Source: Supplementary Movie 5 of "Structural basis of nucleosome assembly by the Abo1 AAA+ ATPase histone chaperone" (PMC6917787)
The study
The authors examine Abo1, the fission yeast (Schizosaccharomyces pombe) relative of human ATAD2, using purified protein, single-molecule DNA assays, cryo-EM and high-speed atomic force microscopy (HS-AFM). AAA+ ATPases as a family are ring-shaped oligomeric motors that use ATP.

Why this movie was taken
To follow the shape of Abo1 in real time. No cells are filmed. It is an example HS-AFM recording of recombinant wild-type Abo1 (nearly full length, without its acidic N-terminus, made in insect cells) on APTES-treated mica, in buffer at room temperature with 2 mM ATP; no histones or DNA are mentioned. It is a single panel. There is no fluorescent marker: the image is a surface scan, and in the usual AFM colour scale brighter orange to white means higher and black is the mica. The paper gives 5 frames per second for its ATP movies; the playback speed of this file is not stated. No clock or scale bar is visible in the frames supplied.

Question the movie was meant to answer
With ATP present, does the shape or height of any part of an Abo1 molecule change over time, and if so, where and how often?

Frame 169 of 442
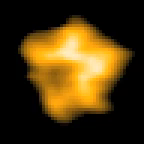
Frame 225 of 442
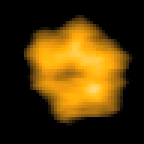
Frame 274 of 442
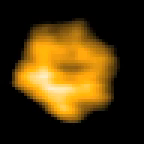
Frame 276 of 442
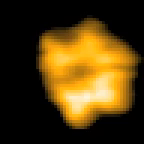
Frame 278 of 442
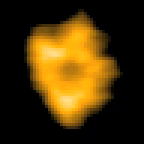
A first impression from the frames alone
The low state is handed between touching subunits within about one scan. Seen: F has its lobe while E is low at 152, and F is low again with E out by 164-169. B is out and C low at 429, and one scan later C has a broad lobe while B is a low shelf. The notes add swaps near 234 and 359 and an earlier B/C swap, with about ten neighbour swaps against about two expected by random shifts. Inference: one interface may relax only when the next opens, so the ring could conserve one open seam and pass it to a neighbour in either direction. This would be coupling without rotary order. Exceptions exist and one molecule is weak evidence.

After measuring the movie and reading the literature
Touching blades sometimes trade the dropped position
In one filmed ring of the motor protein Abo1, 8 of the 13 cases outside disturbed scans in which one blade rose as another dropped within one scan involved touching blades, more than shifted timings give; whether this is molecular signalling or loose attachment to the surface is untested.

Abo1 lies on mica as a six-bladed ring, and in ATP single blades vanish and return. The question is whether the vanishing is passed between touching blades. What cannot be tested here comes first: no ATP-free movie exists in the set, the Walker B mutant opens once and sticks, and only two wild-type molecules are filmed. Cause and mechanism are therefore open.

What is seen: after removing jitter, 35 openings give 20 pairings of one blade rising as another drops within one scan. Fourteen are between touching blades, against 2.6 for shifted tracks. Six fall in disturbed scans; outside them it is 8 of 13. A stricter detector without those scans, allowing two frames, gives 10 against 2.1. Clear cases are at frames 160, 234 and 430; the one at 149 is loose. Other blades stay in place, so the ring has not turned, although four events separate the two readings poorly.

What speaks against it: reshuffling the order of blades, the direct test of adjacency, gives P from 0.017 to 0.3. Overall height correlations show no neighbour effect. The authors' rasters, pooled over three molecules, show excess for opposite as well as adjacent pairs, and the third molecule shows no neighbour excess.

In Supplementary Movie 6 the lower-right and bottom blades trade five times in about 20 seconds, and the paper's Supplementary Fig. 17a plots it. I chose this pair after seeing it. It survives correction for choosing among 15 pairs (P=0.019), not for the choice of window; all-pair step counts there are at chance.

The idea of one conserved open seam fails: the number of blades open together matches independence, and long solitary openings occur.

I therefore keep a narrow claim: in one molecule, touching blades exchange more often than shifted timings give, with one exchanging pair in a second. Coupling across the shared interface is the leading explanation at about 45%; surface attachment and bursts of activity remain serious rivals. The source paper plots these data and calls opening random. The nearest other HS-AFM study opened, on ClpB, saw no clear seam shift. A pairwise timing test is what is new, and it needs many molecules, apo controls and mixed-mutant rings.

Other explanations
1. Passive mechanics or uneven attachment on mica, local rocking without ATP-site signalling: about 28%. For: the same pair repeats, authors concede attachment may bias subunits, activity rises late. Against: other lobes keep angle and shape. Untested: needs apo control.
2. Bursts of activity plus chance, with post-hoc choice of pair: about 22%. For: ring-order permutation mostly non-significant, Movie 6 all-pair null, third molecule negative. Against: local-shift P=0.001; D/E familywise P=0.019.
3. 60-degree hop or blade sliding across the gap: about 3%. For: naive whole-image correlation prefers ±60 at 160, 234, 280, 334; F drifts before 160. Against: landmark test.
4. Tip disturbance, drift or blur alone: about 2%. For: 6 of 14 exchanges fall in disturbed scans. Against: jitter produces opposite-lobe seesaw (A-D -0.72, gone after registration), and new states last many scans.

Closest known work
Nearest: PMC6917787 (source, opened), same recordings and rasters, concludes random opening. New here: a pairwise timing test of neighbour exchange, suggestive only. PMC5984625 (ClpB HS-AFM, passages opened): live ring opening, no clear rotary seam shift, often two opposite seams; no neighbour exchange in passages read. PMC10539301 (human ATAD2 with HS-AFM, passages opened): disappearing blades and inter-subunit signalling motifs; no pairwise timing in passages read. PMC7289582 (commentary, passages opened): repeats random opening. PMC13640644 (Hsp104 biased stochastic interface transitions) and PMC13483934 (AAA+ asymmetry and allostery): search abstracts only.

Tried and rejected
Raw lobe heights contaminated by jitter, registered (a first attempt failed on a software argument). Mean frame-difference correlation by distance: no general neighbour effect. Whole-image rotation test: gap dominates, replaced by landmarks. Conserved single seam: rejected by occupancy. Movie 6 all-pair tests: null; some visible D/E exchanges are missed because lobe height is low and drifts, so sensitivity is poor, but they give no independent support. The D/E result alone survives correction for pair choice.

